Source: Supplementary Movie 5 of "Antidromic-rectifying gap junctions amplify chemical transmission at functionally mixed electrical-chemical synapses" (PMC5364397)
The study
The authors record from the premotor interneurons AVA and the A-type cholinergic motor neurons they contact through both chemical synapses and gap junctions. They disrupt components of either connection and test how worms respond to touch.

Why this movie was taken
It is one of a set of nose-touch films covering wild type, mutants, neuron-specific knockdowns and rescued worms. This worm carries lgc-46(ok2900), a deletion allele of a gene of the Cys-loop ligand-gated ion channel superfamily. In the assay, L4-stage worms are touched on the head with a platinum wire under a stereomicroscope, and the dorsoventral tail swings made during backward movement are counted. Single greyscale panel with one dark worm; no fluorescent marker or colour code. No clock, scale bar or labels appear in the frames seen; frame interval and scale are not stated, and many frames are repeats (about 65 distinct of 390).

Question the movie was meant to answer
How does this mutant worm move before and after a touch to the nose, and how much backward movement, if any, follows?

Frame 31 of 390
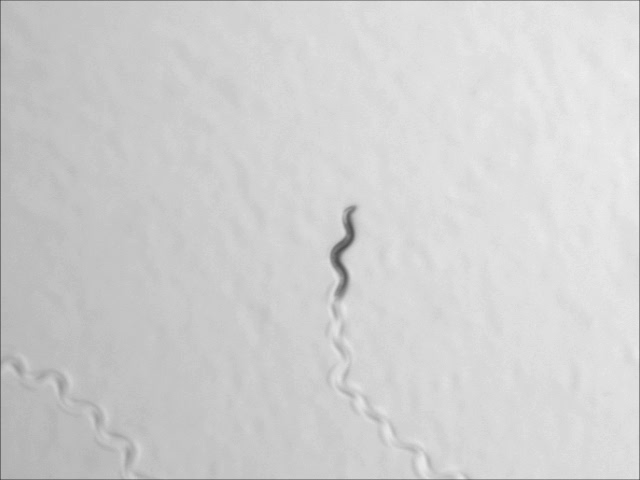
This worm's escape circuit is about to be tested, but for now the animal is at its undisturbed baseline, probably crawling forward. In C. elegans generally, touch to the nose or head excites mechanosensory neurons such as ASH, FLP and ALM/AVM, which drive premotor interneurons including AVA. AVA excites the A-type cholinergic motor neurons through chemical synapses and gap junctions, and these make body-wall muscle contract in waves that run from tail to head, so the worm backs up. Forward crawling instead relies on AVB and the B-type motor neurons, with waves running head to tail.

The worm lacks normal LGC-46, a Cys-loop channel subunit that other work links to acetylcholine-gated anion currents at cholinergic motor neuron terminals. The touch asks whether losing it changes how much reversal the circuit produces.

Here, alternating dorsal and ventral bends form a smooth wave along the body, so this mutant's motor neurons and muscles can still shape an ordinary crawling posture. The sinuous groove in the agar meets only one end, which is probably the tail, making the pale, tapered free end the head. One frame cannot prove direction, and no wire is visible yet.

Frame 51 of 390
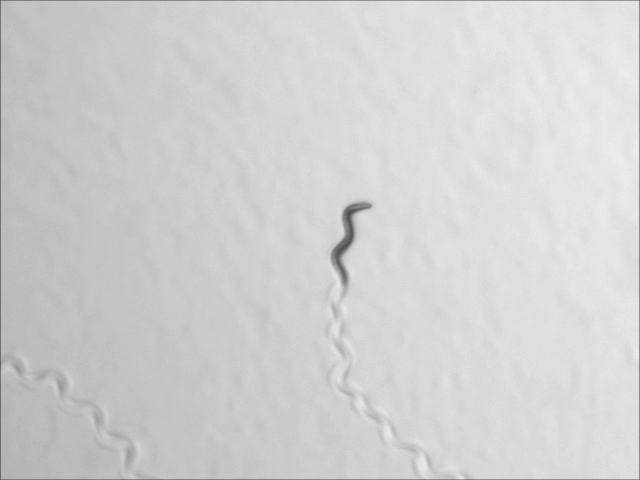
The worm is crawling forward, which confirms the earlier guess about direction: the pale tip leads onto fresh agar while the tail pulls out of its last position and leaves groove behind it. The mid-body bends stay almost fixed on the agar as the worm slides through them. Relative to the body, each bend is therefore passing from head to tail, and the body gains ground with little slip. In C. elegans this pattern is driven by AVB and the B-type motor neurons, so the forward circuit is probably working in this lgc-46 mutant.

The head has swung strongly to one side and keeps extending that way, so the newest bend is sharper than those behind it. Head motor neurons such as SMD and RMD probably set this bend, as part of a normal head swing or the start of a turn. No wire is visible and the worm has not backed up, so the bend gives no evidence of a touch response.

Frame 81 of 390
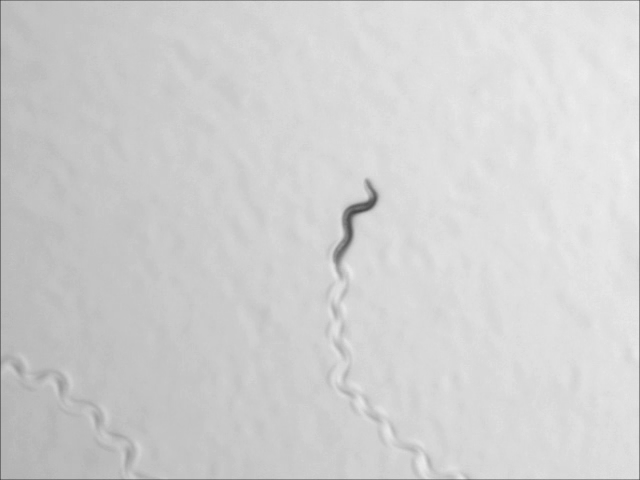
The worm is still crawling forward, and its head has now reversed its bend, so the muscles on the opposite side of the head have taken over. The tip first hooks back, then the curve deepens as the head pushes onto fresh agar. This favours the sharp bend in the last note being half of an ordinary head swing, since a deep turn would have kept curling the same way.

The earlier bend stays nearly where the head made it, and the neck now passes through it while the tail withdraws and exposes more groove. The wave is therefore still passing backward along the body. Other work suggests that B-type motor neurons sense bending of the body just ahead and copy it, which probably carries each head bend tailward here. Alternation and propagation thus both persist in this lgc-46 mutant. No wire or reversal has appeared, so the escape circuit remains untested.

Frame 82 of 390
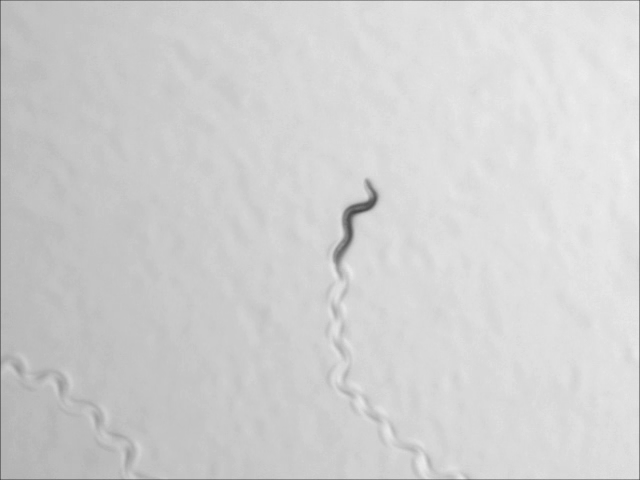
The worm has not visibly moved since the last frame: its head bend, mid-body curves and tail position in the groove are all unchanged. Because many frames in this film are repeats, this is most likely the same moment shown again, so the stillness cannot be read as a pause in the forward motor program or as freezing in response to touch.

The state of the system is therefore as before, with the head partway through its swing to the opposite side and the body still holding the bends it made while crawling forward. No wire has reached the head and the tail has not pushed back into its groove, so nothing here yet tests whether AVA and the A-type motor neurons can drive a reversal in this lgc-46 mutant.

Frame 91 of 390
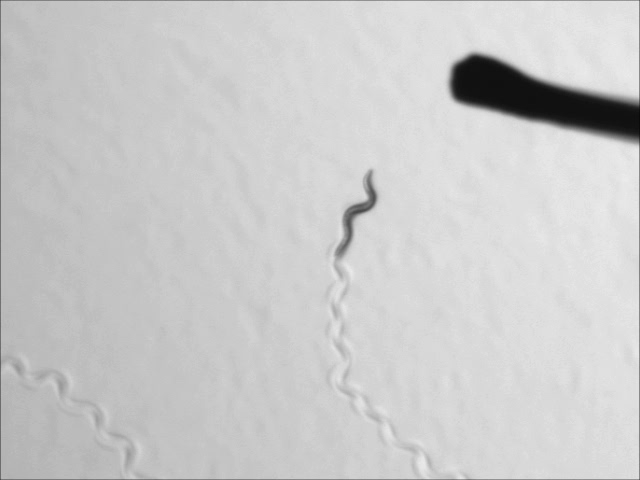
The worm is still running its forward program as the platinum wire arrives, so the touch receptors have not yet been challenged. The wire tip is ahead of the head and off to one side, roughly a body length away, with clear agar between them. Meanwhile the head has pushed a little farther onto fresh agar and the tail has pulled out of another stretch of groove, while the mid-body bends hold their places on the surface.

The head is also straightening out of its last swing, and its very tip now hooks the other way. Head muscle activity has probably begun to switch sides again, as the ordinary swing rhythm would predict; turning toward the wire is possible but not needed to explain it.

Nothing suggests that the wire's approach alone has recruited AVA and the A-type motor neurons. This forward-moving state is the baseline against which any reversal in this lgc-46 mutant can be judged.

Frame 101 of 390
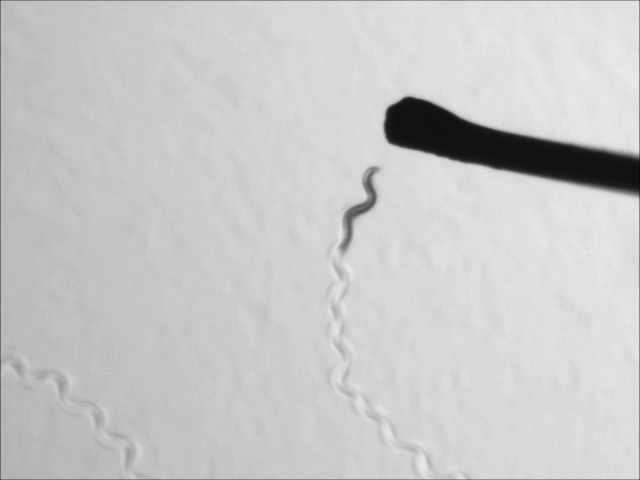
The worm keeps crawling forward as the wire closes in, so nothing yet suggests that its escape circuit has been triggered. The head has completed the switch suggested in the last note: what was a slight hook at the tip is now a clear bend toward the wire's side, leaving a new curve of opposite sign just behind the nose. The older bends hold their places on the agar while the tail slides forward out of a little more groove, so the wave is still passing from head to tail.

The wire tip is now only about a third of a body length from the nose, but clear agar still separates them. Touch neurons such as ASH and FLP need mechanical contact to report touch, so they have probably not been stimulated. The head bends toward the wire rather than withdrawing, which argues against early avoidance and fits an ordinary swing better than attraction.

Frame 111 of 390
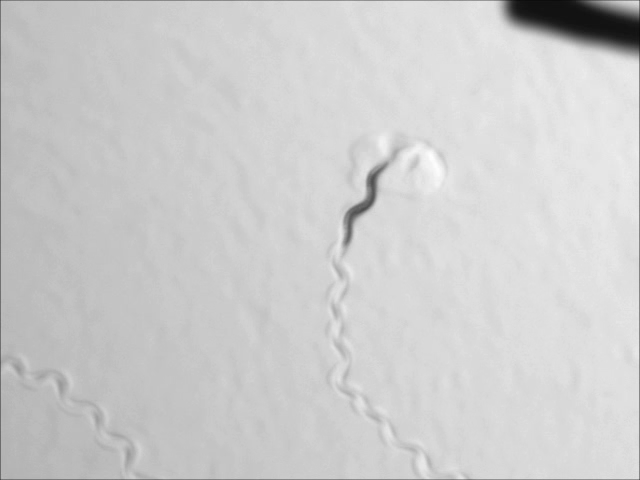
The worm has almost certainly just been touched, yet its body has not visibly backed up. The wire is already lifted away, and a fresh dent in the agar surrounds the head where the wire or its liquid film pressed down. The contact itself falls between distinct frames, so its exact place and force on the head are unknown. It probably opened mechanically gated channels in neurons such as ASH, FLP or ALM/AVM, which feed AVA.

The hooked nose has straightened and extends toward the dent. Renewed forward thrust or a pull from the wire could do this, and the dent's optical edges partly hide the tip. The mid-body bends remain close to where they were, and the tail sits at or slightly ahead of its last position instead of pushing back into the groove. A-type motor neurons have therefore not yet produced a visible tail-to-head wave. With so little time since contact, this could be response delay and does not show that the lgc-46 mutant fails to reverse.

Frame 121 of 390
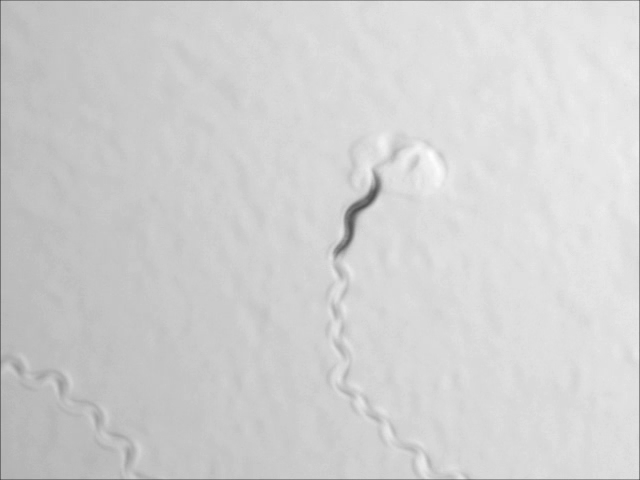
The worm has begun backing up, so the touch did reach the escape circuit and the stillness in the last note was probably response delay. The head has withdrawn from the dent, exposing the track it made there, while the tail has pushed back into the groove by roughly a sixth of a body length and bent into its next curve. The mid-body bends stay nearly fixed on the agar as the body slides tail-first through them. Relative to the body, the wave now travels from tail to head.

The wire had already lifted clear, so the worm is unlikely to have been dragged. AVA has probably overridden the forward circuit and recruited the A-type motor neurons; the tail's fresh bend fits their drive, though the groove may help guide it. This lgc-46 mutant can therefore start a reversal, but such a short retreat does not yet show how many tail swings it can sustain.

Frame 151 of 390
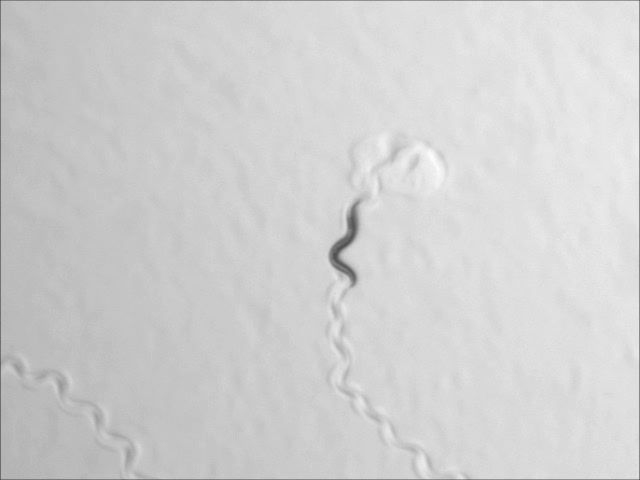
The worm is sustaining its reversal, and the tail now generates bends of its own. The animal has backed up by roughly another third of a body length, pulling its head clear of the dent. The tail first curled to one side, then pushed outward past the old groove, and its tip is now turning back the other way. A bend that deep, outside the groove, weakens the earlier idea that the track was steering the tail and favours active drive from A-type motor neurons, probably under continued AVA excitation.

The bend the tail made stays almost fixed on the agar as the body slides back through it, so it now lies in the posterior body, while the head follows through the older bends. The tail-to-head wave is therefore propagating in this lgc-46 mutant. In other work, losing LGC-46 prolongs evoked acetylcholine release from motor neurons (PMC5102579), which might be expected to deepen tail bends. This reversal does not show that: the bend is about as curved as the worm's own head bends before touch, and a wild-type worm filmed in the same assay bends its tail at least as deeply while backing. So far the tail has made about one swing and begun the next.

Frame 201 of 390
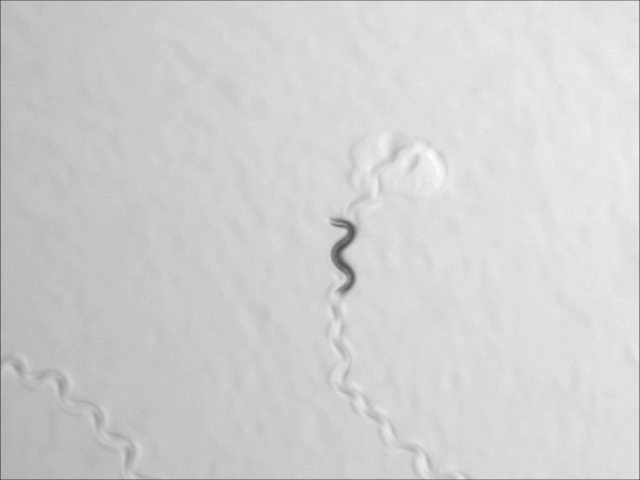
The reversal ends in this interval and the worm restarts forward crawling in a new direction. At first the body keeps backing through its bends by about another quarter of its length, and the tail completes its second swing, crossing to the opposite side. Backing then stalls with the tail almost still, and during this stall the nose begins to hook away from the dent. As the hook deepens, the tail slides forward out of its last curve, so the wave has flipped back to head-to-tail.

AVA drive to the A-type motor neurons has probably fallen as AVB and the B-type neurons regained control. Head neurons such as SMD, perhaps with RIV, probably set the sharp new head bend. It leaves the old track, as expected of reorientation after an aversive touch, but is not yet a deep omega turn.

This lgc-46 mutant thus made roughly two tail swings over about three-quarters of a body length. A wild-type worm filmed in the same assay backed up for about one and a half body lengths with five or six swings, and a rescued ok2900 worm went at least as far. This reversal is therefore short beside them, but one worm of each and an unknown touch force cannot show that the mutation is the cause.

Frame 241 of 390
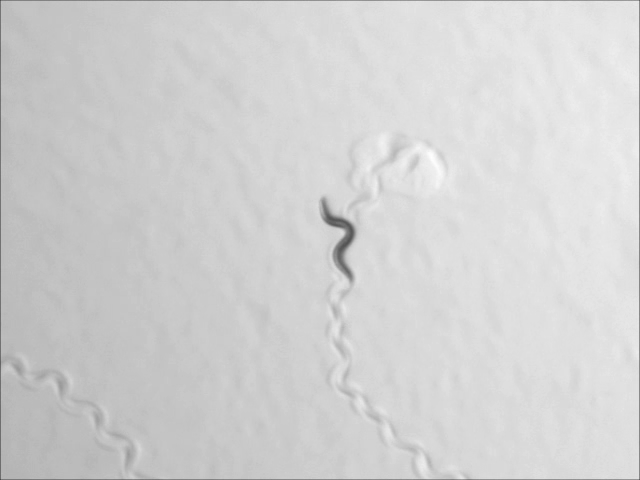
The worm is now clearly crawling forward again, confirming that its reversal has ended at roughly two tail swings. The tail has slid ahead by about a sixth of a body length, leaving fresh groove behind it, while the mid-body bends hold their places on the agar, so the wave is again passing from head to tail. This probably reflects AVB and the B-type motor neurons keeping control as AVA activity stays low.

The sharp head bend has not deepened into an omega turn. The neck advances through it beside the old track, while the head swings the opposite way, as muscles on the other side of the neck take over. The head now points nearly along its original heading, so the earlier note's "new direction" looks more like a sidestep so far. In this lgc-46 mutant, both the return to forward crawling and head alternation therefore remain possible after touch.

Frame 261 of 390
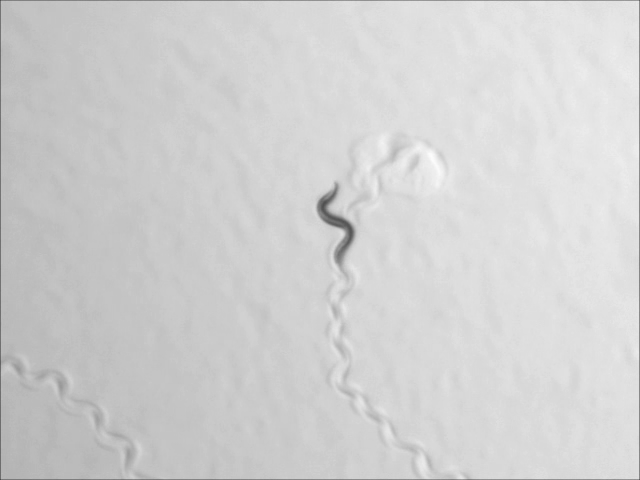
The worm is sustaining its forward run, and its head has gone through most of another swing, so the forward rhythm has resumed after the touch. The head first curls toward the side of the old track and dent, then its tip turns back the other way as it extends, suggesting that muscles on the opposite side of the head are taking over. SMD and RMD probably drive this alternation.

The curve left by that swing stays put on the agar as the neck enters it, and the bend behind it also holds its place. The tail meanwhile slides forward by about a fifth of a body length, out of its last curve. The head-to-tail wave is therefore again carrying bends along the whole body, probably through B-type motor neurons.

The head now advances close beside the dent without recoiling, and the tail makes no renewed backward push. Continued forward progress strengthens the sidestep reading over a lasting turn away, and leaves this lgc-46 mutant's count at roughly two tail swings.

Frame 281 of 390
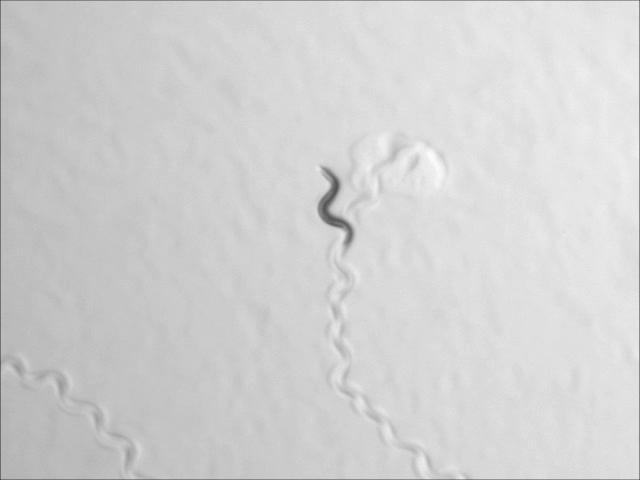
The worm keeps its forward rhythm going, and its head now completes the change of side that was only starting at the tip. The nose first curls away from the dent, then the head extends in that direction onto fresh agar, leaving a new bend of opposite sign in the neck. Muscles on the other side of the head have therefore taken over, probably through SMD and RMD.

The two older bends hold their places as the tail slides forward by about a fifth of a body length, exposing more groove. Nose and tail advance by similar amounts, so the wave still carries the whole body with little slip, as expected if AVB and the B-type motor neurons remain in control.

The head now points away from the dent and old track, so the earlier sidestep reading is less secure. A single half swing cannot separate a lasting turn from ordinary alternation. This lgc-46 mutant shows no further reversal.

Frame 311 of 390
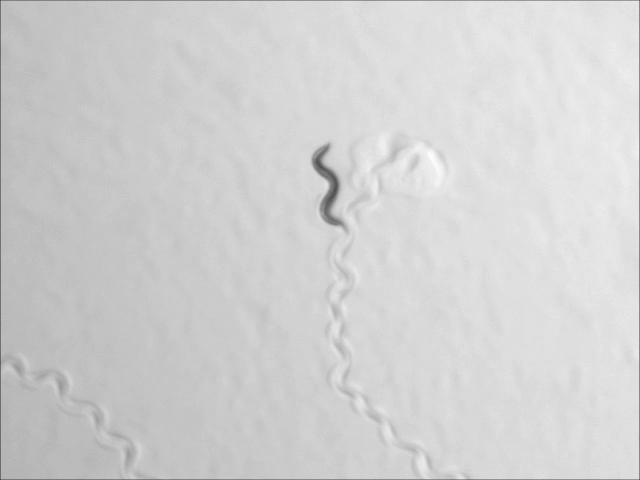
The worm is still crawling forward, and its head has now swung back toward the side of the dent. Ordinary alternation therefore explains the earlier bend away from it better than a continuing turn does. The head first extends away from the dent, then its tip hooks back and pushes onto fresh agar, leaving a new bend just behind it. This fits head muscles on opposite sides taking turns, probably under SMD and RMD control.

The two older bends hold their places while the tail draws through the last curve and slides forward by roughly a quarter of a body length. B-type motor neurons are probably still passing each head bend tailward.

Averaged over these swings, the worm's course roughly continues the long track but diverges from the final stretch into the dent, suggesting a modest change of course. This lgc-46 mutant makes no new backward push, so its count stays at roughly two tail swings.

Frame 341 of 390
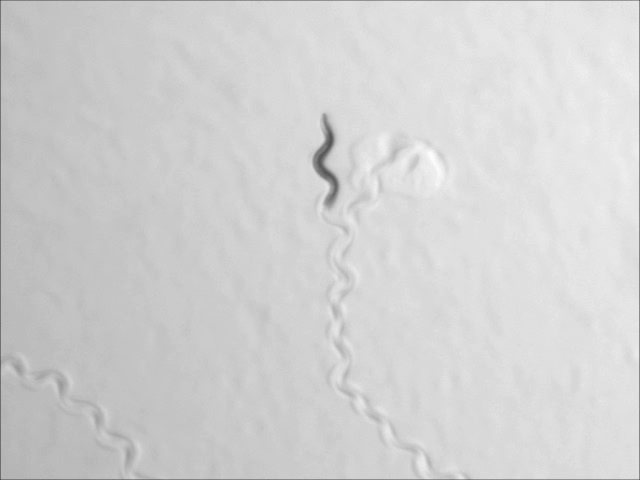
The worm is sustaining its forward run, and its head has begun the next half swing, away from the dent. The head first extends toward the dent's side. Its tip then turns back and pushes nearly straight ahead, leaving a new bend behind it that is shallower than the older ones. Muscles on the other side of the head are probably taking over under SMD and RMD control, with the swing perhaps still incomplete.

The two older bends hold their places while nose and tail each advance by roughly a third of a body length. The wave still runs head to tail with little slip, as expected if AVB and the B-type motor neurons stay dominant.

The tail has now left the fork where the pre-touch and post-reversal tracks separate, so the whole body follows the new path, and the nose has passed the dent. This supports the modest change of course. The lgc-46 mutant shows no second reversal.

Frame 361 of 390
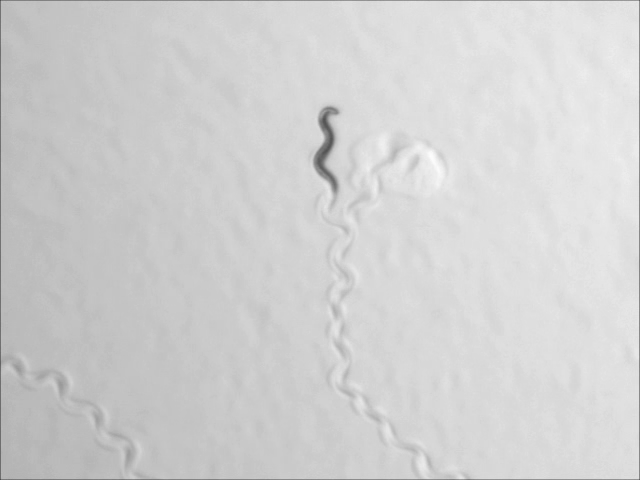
The worm is still crawling forward, and its head has switched sides again: the swing away from the dent ended early, and the head now bends sharply toward the dent's side. The head first extends a little farther, then its tip turns over and curls until the nose points almost across the body axis. Muscles on the dent side of the head are probably contracting strongly under SMD and RMD control.

The bends farther back hold their places while the tail draws forward out of the hindmost curve, advancing by only a little over a tenth of a body length. Progress is somewhat slower than in the preceding stretch, but the head-to-tail wave continues, and the nose curls without the tail pushing back, so this is not a second reversal.

The hook could begin a deeper turn, but similar hooks earlier in this movie resolved into ordinary swings. The uneven half swings may be steering the worm slightly, or may simply be normal variation. The lgc-46 mutant's count remains roughly two tail swings.

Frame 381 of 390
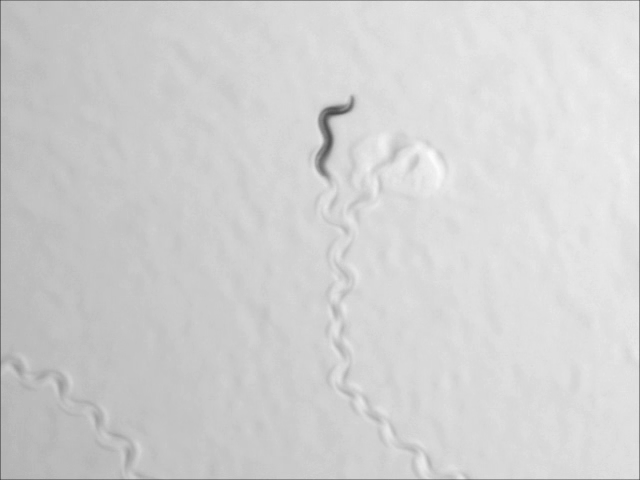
The worm keeps crawling forward, and the sharp head hook resolves into another swing instead of deepening into an omega turn. The head first pushes out toward the dent's side, almost at a right angle to the body. Its tip then turns back toward the original heading as muscles on the opposite side of the head probably take over, again under SMD and RMD control. The angled bend stays where the head made it and the neck slides into it, while the tail advances by roughly a fifth of a body length. The forward wave, probably driven by AVB and the B-type motor neurons, therefore persists.

This bend is sharper than the preceding shallow half swing, so it could shift the worm's course toward the dent's side, but the tip's return makes a lasting turn uncertain. The worm made a nearly identical hook, equally sharp and to the same side, before it was touched, so this one is probably ordinary variation in its forward swings and not an effect of the touch. Near the end of the film, this lgc-46 mutant has shown one reversal of roughly two tail swings and a sustained return to forward crawling. That is fewer swings than in the wild-type film of the set; whether it is a consistent deficit requires repeated trials.

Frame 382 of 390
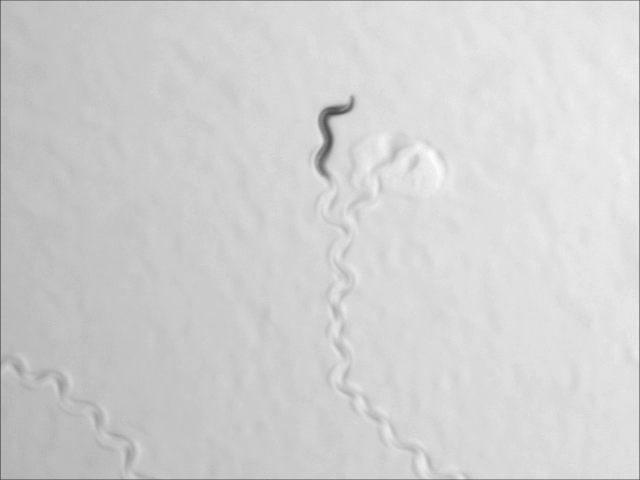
The worm has not visibly moved since the last frame: its head hook, the bends farther back and the tail's position in the groove are all unchanged. As this film repeats many frames, this is most likely the same moment shown again, so the stillness cannot be read as a pause in the forward motor program or as a sign that AVA has been recruited again.

The system therefore remains as last described, with the head partway through turning back toward its original heading and the body still holding bends laid down during forward crawling. Whether the sharp head bend will shift the worm's course stays open. The tail has not pushed back into its groove, so this lgc-46 mutant's count remains one reversal of roughly two tail swings.

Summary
In C. elegans, touch to the head excites mechanosensory neurons that drive AVA. AVA recruits A-type motor neurons, whose tail-to-head waves back the worm up, while AVB and B-type neurons support forward crawling. None of these cells is labelled here, so their roles are inferred from movement. From frames 31 to 101, this lgc-46 mutant crawled forward with regular head swings, its bends staying nearly fixed on the agar. The wire approached at frames 91–101 without visibly provoking avoidance. By frame 111 it had lifted away, leaving a dent around the head, and the worm had not yet visibly backed up. By frame 121 the worm was reversing, and by frame 151 its tail was making bends of its own. Backing stalled at about frames 171–191, after roughly three-quarters of a body length, as the nose began to hook to a new side, and by frame 201 the worm was sliding forward. It then crawled forward along a new branch past the dent, with no second reversal or omega turn.

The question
This worm crawled forward in a coordinated way before touch (frames 31–101), then backed up for roughly two tail swings (frames 121–181), and resumed forward crawling (frames 201–382). Losing normal LGC-46 therefore did not abolish touch-evoked reversal or forward movement, and backing began as promptly as in the wild-type film. The response was short beside the other films of the set: the wild-type worm backed for about one and a half body lengths with five or six tail swings, and a rescued ok2900 worm for close to two body lengths, both ending in a tight omega turn. The other deletion allele, ok2949, also backed for only about two-thirds of a body length with two or three swings, and its rescued worm again went close to two body lengths. The films thus suggest that LGC-46 helps sustain the reversal once it starts. Each condition is one chosen worm, contact falls between the distinct pictures and touch force is unknown, and behaviour alone cannot place the effect at the AVA synapse.

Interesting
First, the reversal was short but its bends were not weak (frames 121–181): tail bends were about as curved as the worm's head bends before touch and no deeper than wild type's. In other work, LGC-46 loss prolongs evoked acetylcholine release from motor neurons (PMC5102579), which alone would not obviously shorten a reversal. A worm with lgc-46 knocked down only in A-type neurons backed for an intermediate distance (about 0.85 body length), so the channel may act in those cells. Moderate confidence that the mutant reversal is short, low confidence in the site; record A-type neuron currents while activating AVA in wild type, mutant and A-type-specific rescue.

Second, the worm restarted forward with a sharp head bend but no omega turn, and its course changed only modestly (frames 201–382). In wild-type worms, short touch-evoked reversals usually end in shallow head bends and modest deflections, and longer ones in omega turns (PMC3614513), so the missing turn probably follows from the short reversal and is not a separate defect. Fairly secure as an observation, moderate on the cause; prolong the mutant's reversal by activating AVA and ask whether omega turns return.

Third, forward progress was slow at restart (frames 211–241, roughly half the pre-touch rate) and then exceeded it by about a third (frames 271–341). Drive may pass gradually from AVA to AVB, followed by arousal after touch, though changes in path shape may contribute. Low confidence; track speed after real and sham touches in many worms, with AVA and AVB imaging.

